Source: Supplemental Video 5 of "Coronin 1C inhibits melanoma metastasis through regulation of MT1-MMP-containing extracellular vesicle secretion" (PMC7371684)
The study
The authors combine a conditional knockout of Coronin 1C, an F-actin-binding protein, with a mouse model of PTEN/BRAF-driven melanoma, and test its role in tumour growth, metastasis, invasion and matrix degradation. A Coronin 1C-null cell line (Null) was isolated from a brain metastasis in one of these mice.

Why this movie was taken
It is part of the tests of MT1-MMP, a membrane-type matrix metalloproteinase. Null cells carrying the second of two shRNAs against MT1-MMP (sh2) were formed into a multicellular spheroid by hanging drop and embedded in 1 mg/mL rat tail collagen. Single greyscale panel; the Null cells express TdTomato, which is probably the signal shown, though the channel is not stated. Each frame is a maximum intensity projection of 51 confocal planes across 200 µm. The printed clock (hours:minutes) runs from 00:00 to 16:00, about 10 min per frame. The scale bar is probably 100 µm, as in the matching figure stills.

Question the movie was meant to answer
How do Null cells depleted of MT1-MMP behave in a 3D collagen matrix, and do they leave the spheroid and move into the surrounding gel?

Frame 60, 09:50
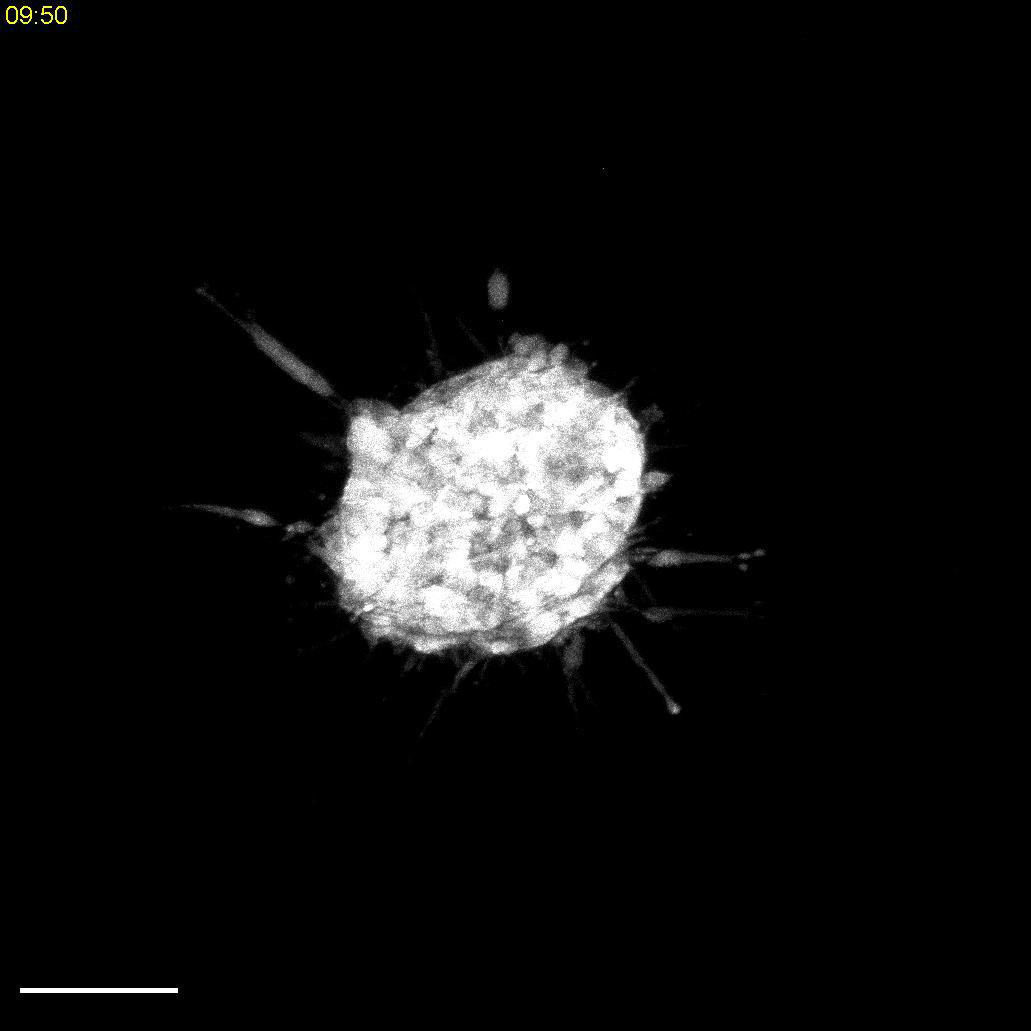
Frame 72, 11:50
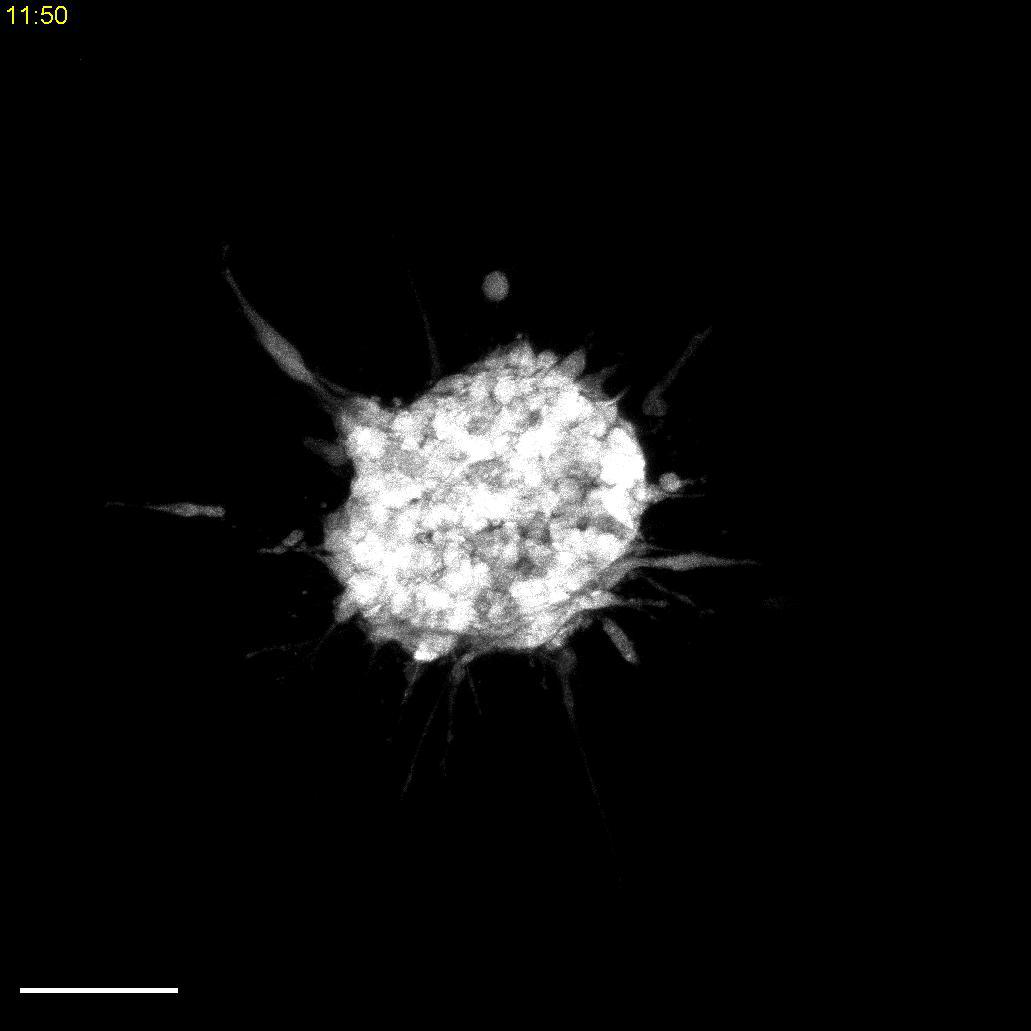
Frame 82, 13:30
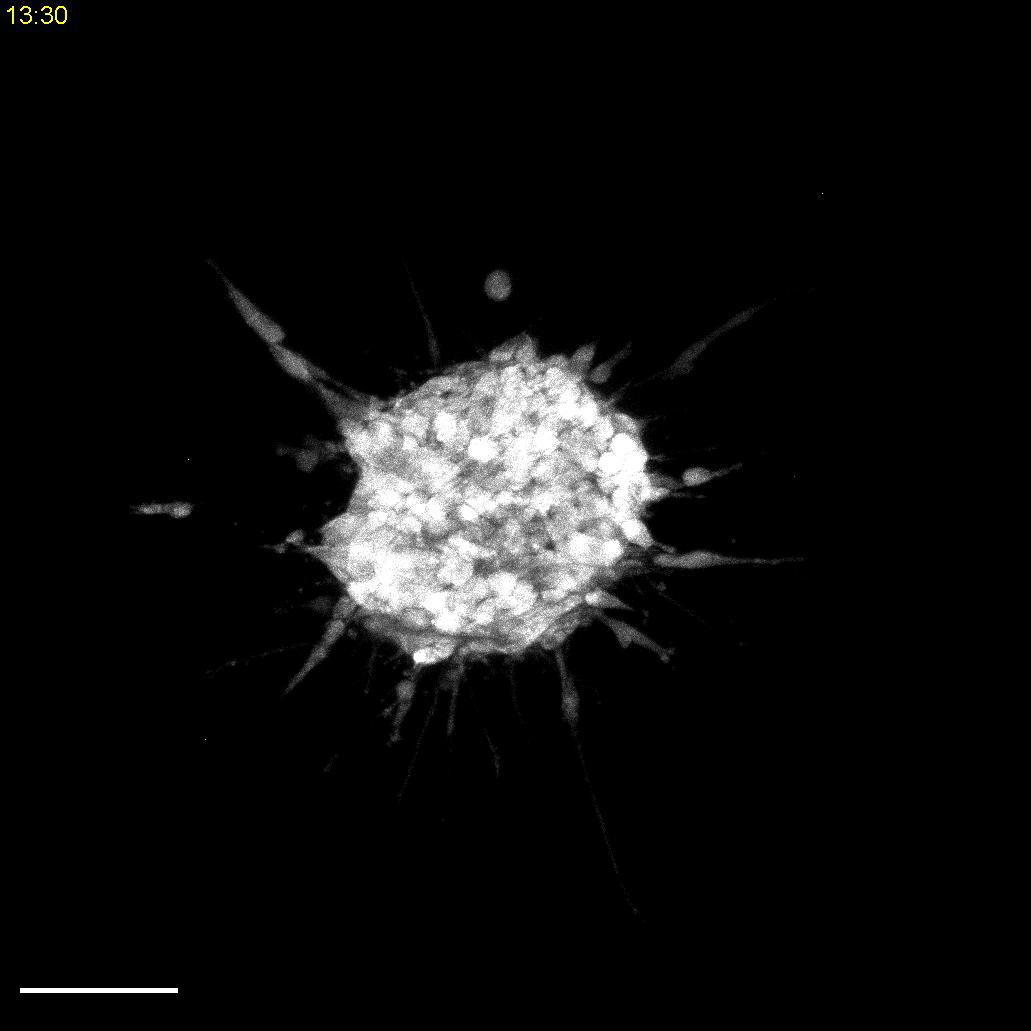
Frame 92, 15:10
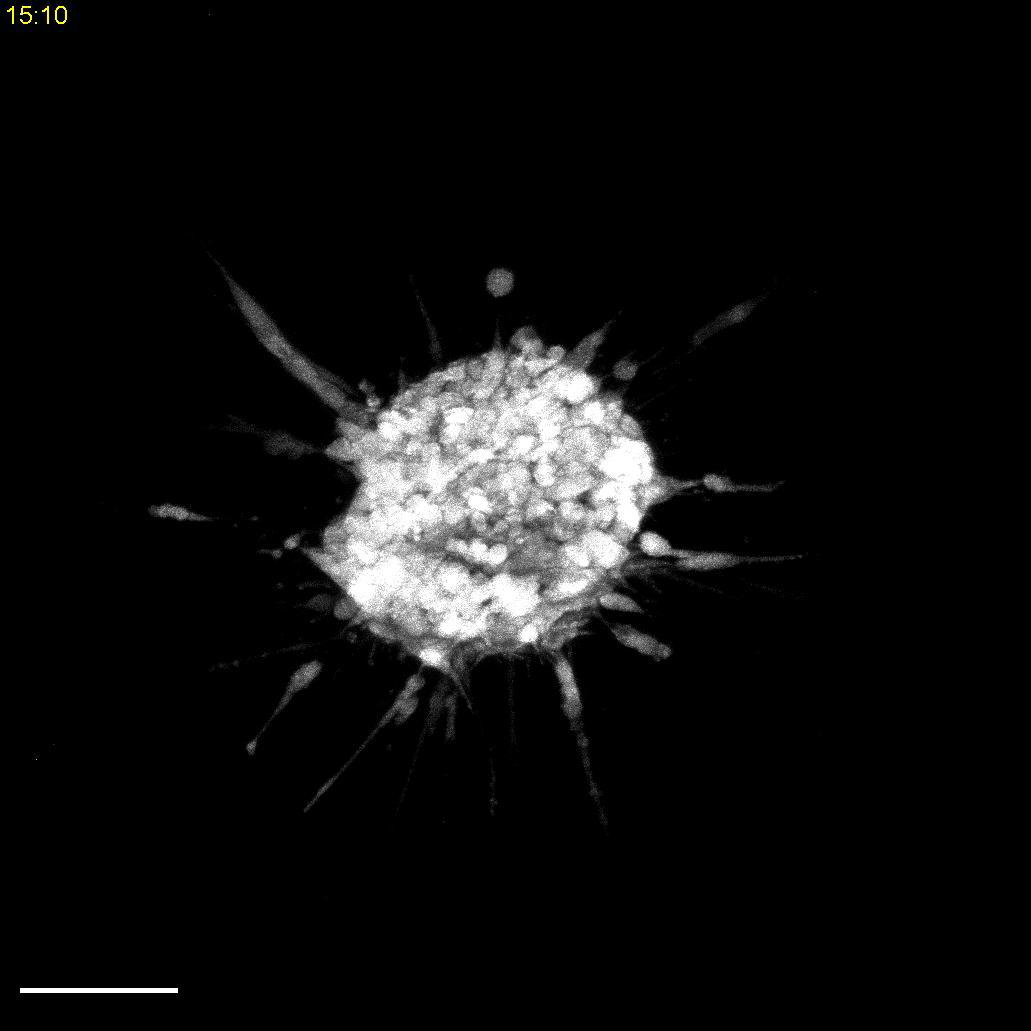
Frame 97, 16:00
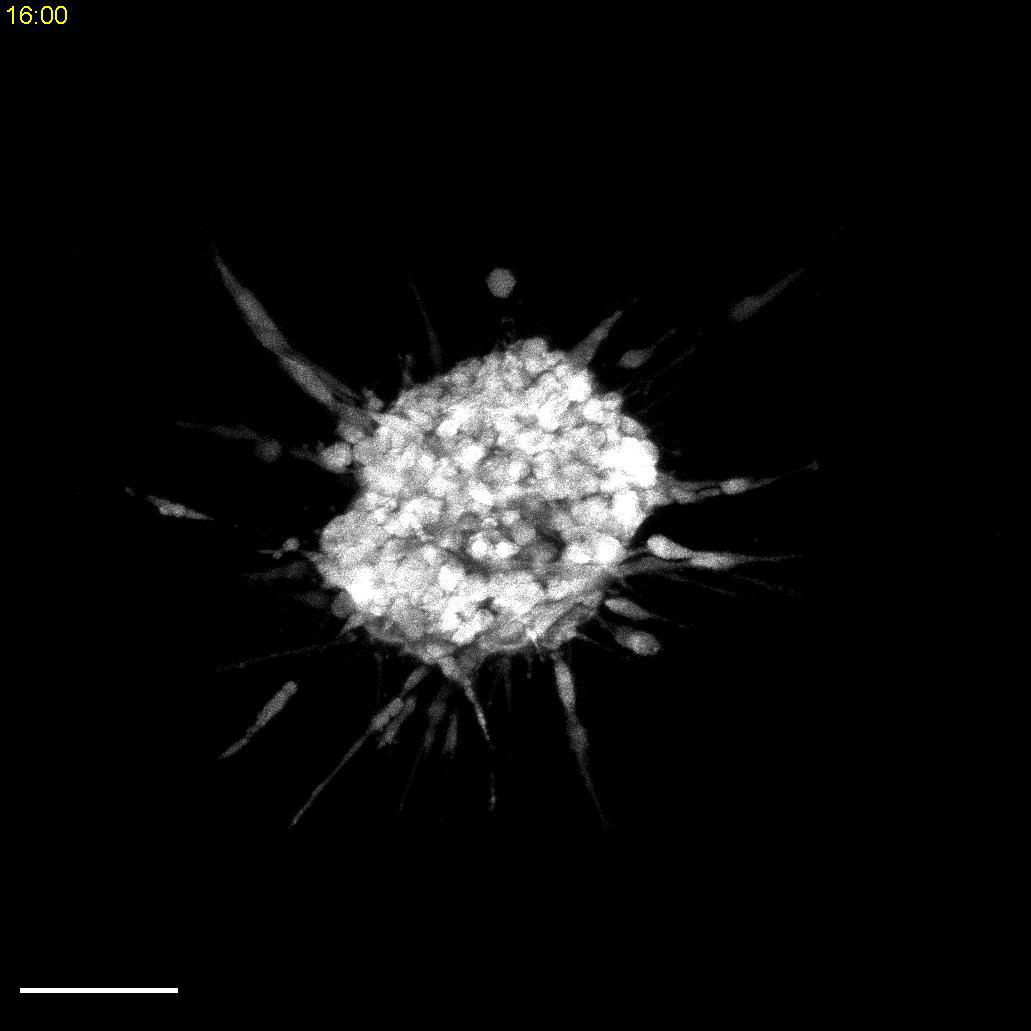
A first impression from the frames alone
Bodies lined up in tandem occur on more than one track. The notes describe two bodies in line only at the corner cell. In the late close-ups other strands also show two swellings in line: the thread-bearing cell from about 13:40, and adjacent strands near the opposite pole at 15:30-16:00. If these are separate cells, followers use tracks opened or aligned by others, which could matter most when MT1-MMP is low and new paths are costly. Alternatives are overlap in projection, division in a confined track, or one cell with a nuclear bulge and a second cytoplasmic bulge, as nuclear piston or constriction behaviour would give.

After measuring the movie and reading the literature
One melanoma cell follows another along a line
In a melanoma cell cluster with reduced MT1-MMP, a second, brighter cell leaves the cluster along the line already taken by a first cell; similar queues appear on one strand each in two other movies of the paper, one of them without the knockdown.

What cannot be tested comes first: these movies have no nuclear label, depth or collagen signal, and one spheroid per condition. They cannot show a physical tunnel, who opened it, or an effect of MT1-MMP level.

The first reader saw two swellings in line on several tracks and asked whether they are separate cells. Of five strands or groups I followed, one is clearly two cells, one probably is, one possibly is, and two are not shown to be.

The clear one is the south, thread-bearing track. A dim cell leaves alone, its body moving from about 30 to 54 um along the line by frame 79, then nearly stopping. At the reader's time, frame 83, there is only this cell and a thin neck. At frame 87 a body about twice as bright comes out of the spheroid on the same line, overlaps the leader in projection at frames 88-93, and at frame 97 stands behind it with a dimmer neck between. Unequal brightness and entry from the spheroid rule out a single bulging cell and make division very unlikely. On the corner track two or three bodies overlap. Against the reader's wider grouping, two southwest bodies lie side by side and the east spindle's two swellings merge.

The same queueing is seen on one strand in each of two other movies: Video 4, the other knockdown, and Video 3, Coronin 1C overexpression without knockdown. Rescue gives no consistent excess; Null is too dense. An in-line-partner test was unstable: in this movie p ran from 0.0015 to 0.296 and no frame passed 0.05 once pairs that could be one cell were removed. The OE movie argues against a link to scarce MT1-MMP.

Figures 3 and 7 and the supplement show velocities and stills, and a keyword reading of the text found nothing on followers. Tracks filling with followers is stated in a melanoma spheroid paper (PMC10753497) and shown with two colours in breast spheroids (PMC9343607). What is left as new is only this instance.

Two side points. The movie titled sh2 matches the figure row labelled sh1, and the reverse for Video 4. And on two of three measured strands a paused leader advanced after a follower came up; but the Video 4 leader had earlier run with no bright follower behind it, and no follower-free strands were counted. Nuclear labels, two colours, collagen reflectance and counts of leader restarts with and without followers would test it.

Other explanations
1. Division in a confined track: south about 3% (unequal brightness, entry from the spheroid); corner's two similar bodies about 20%.
2. One cell with two swellings: fits the south cell itself at frames 76-78 and the east spindle, whose swellings merge (about 60% there); about 2% for south frames 87-97.
3. Projection overlap at different depths: about 20%, not excludable from one projected view; the SW neighbours side by side show that strands do lie close.
4. Collagen aligned by spheroid traction, not a leader-opened path: about 50%, untestable here.
5. Chance from crowding: not excluded for main as a whole, since p is 0.083-0.296 for well separated pairs; less likely in OE and Video 4 (p=0.006-0.049 for most frames, 0.179 for OE frame 89). Jitter also destroys ordinary radial alignment.

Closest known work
Nearest opened: PMC10753497 (passages). MV3 melanoma spheroids in collagen; the introduction says MMP-made tracks guide cells and fill with followers, and results show interface-guided, strand-like migration under an MMP inhibitor. Same: melanoma spheroid, collagen, track filling, low proteolysis. Differs: preset cleft, 2 or 6 mg/mL, broad inhibitor.
PMC9343607 (passages): breast 4T1 leaders make microtracks that 67NR cells follow, MMP-dependent, two colours. Differs: mixed lines, breast cancer, days.
PMC4589685 and PMC3367809: search abstracts only.
Left as new: only the instance, namely one clear follower in an MT1-MMP shRNA spheroid at 1 mg/mL collagen.

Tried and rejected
Excess tandem order as a statistical claim: unstable. Main p ranges from 0.0015 to 0.296; Rescue 0.719 and 0.235, 0.047-0.880; Null below 0.002 but 0.022-0.825; OE 0.038 and 0.082, 0.005-0.179; Video 4 up to 0.0055, 0.003-0.049. Many looks, uncorrected.
Follower faster than leader: dropped, since the Video 4 follower (about 60 um/h) and its leader's earlier run are similar.
Isolated-ball brightness control: near saturation, uninformative, so the south follower's brightness rests on comparison with the leader in the same frame.
Knockdown specificity: OE shows tandems too.
Search for contact-driven release of a leader: no match in titles and abstracts, a weak negative.

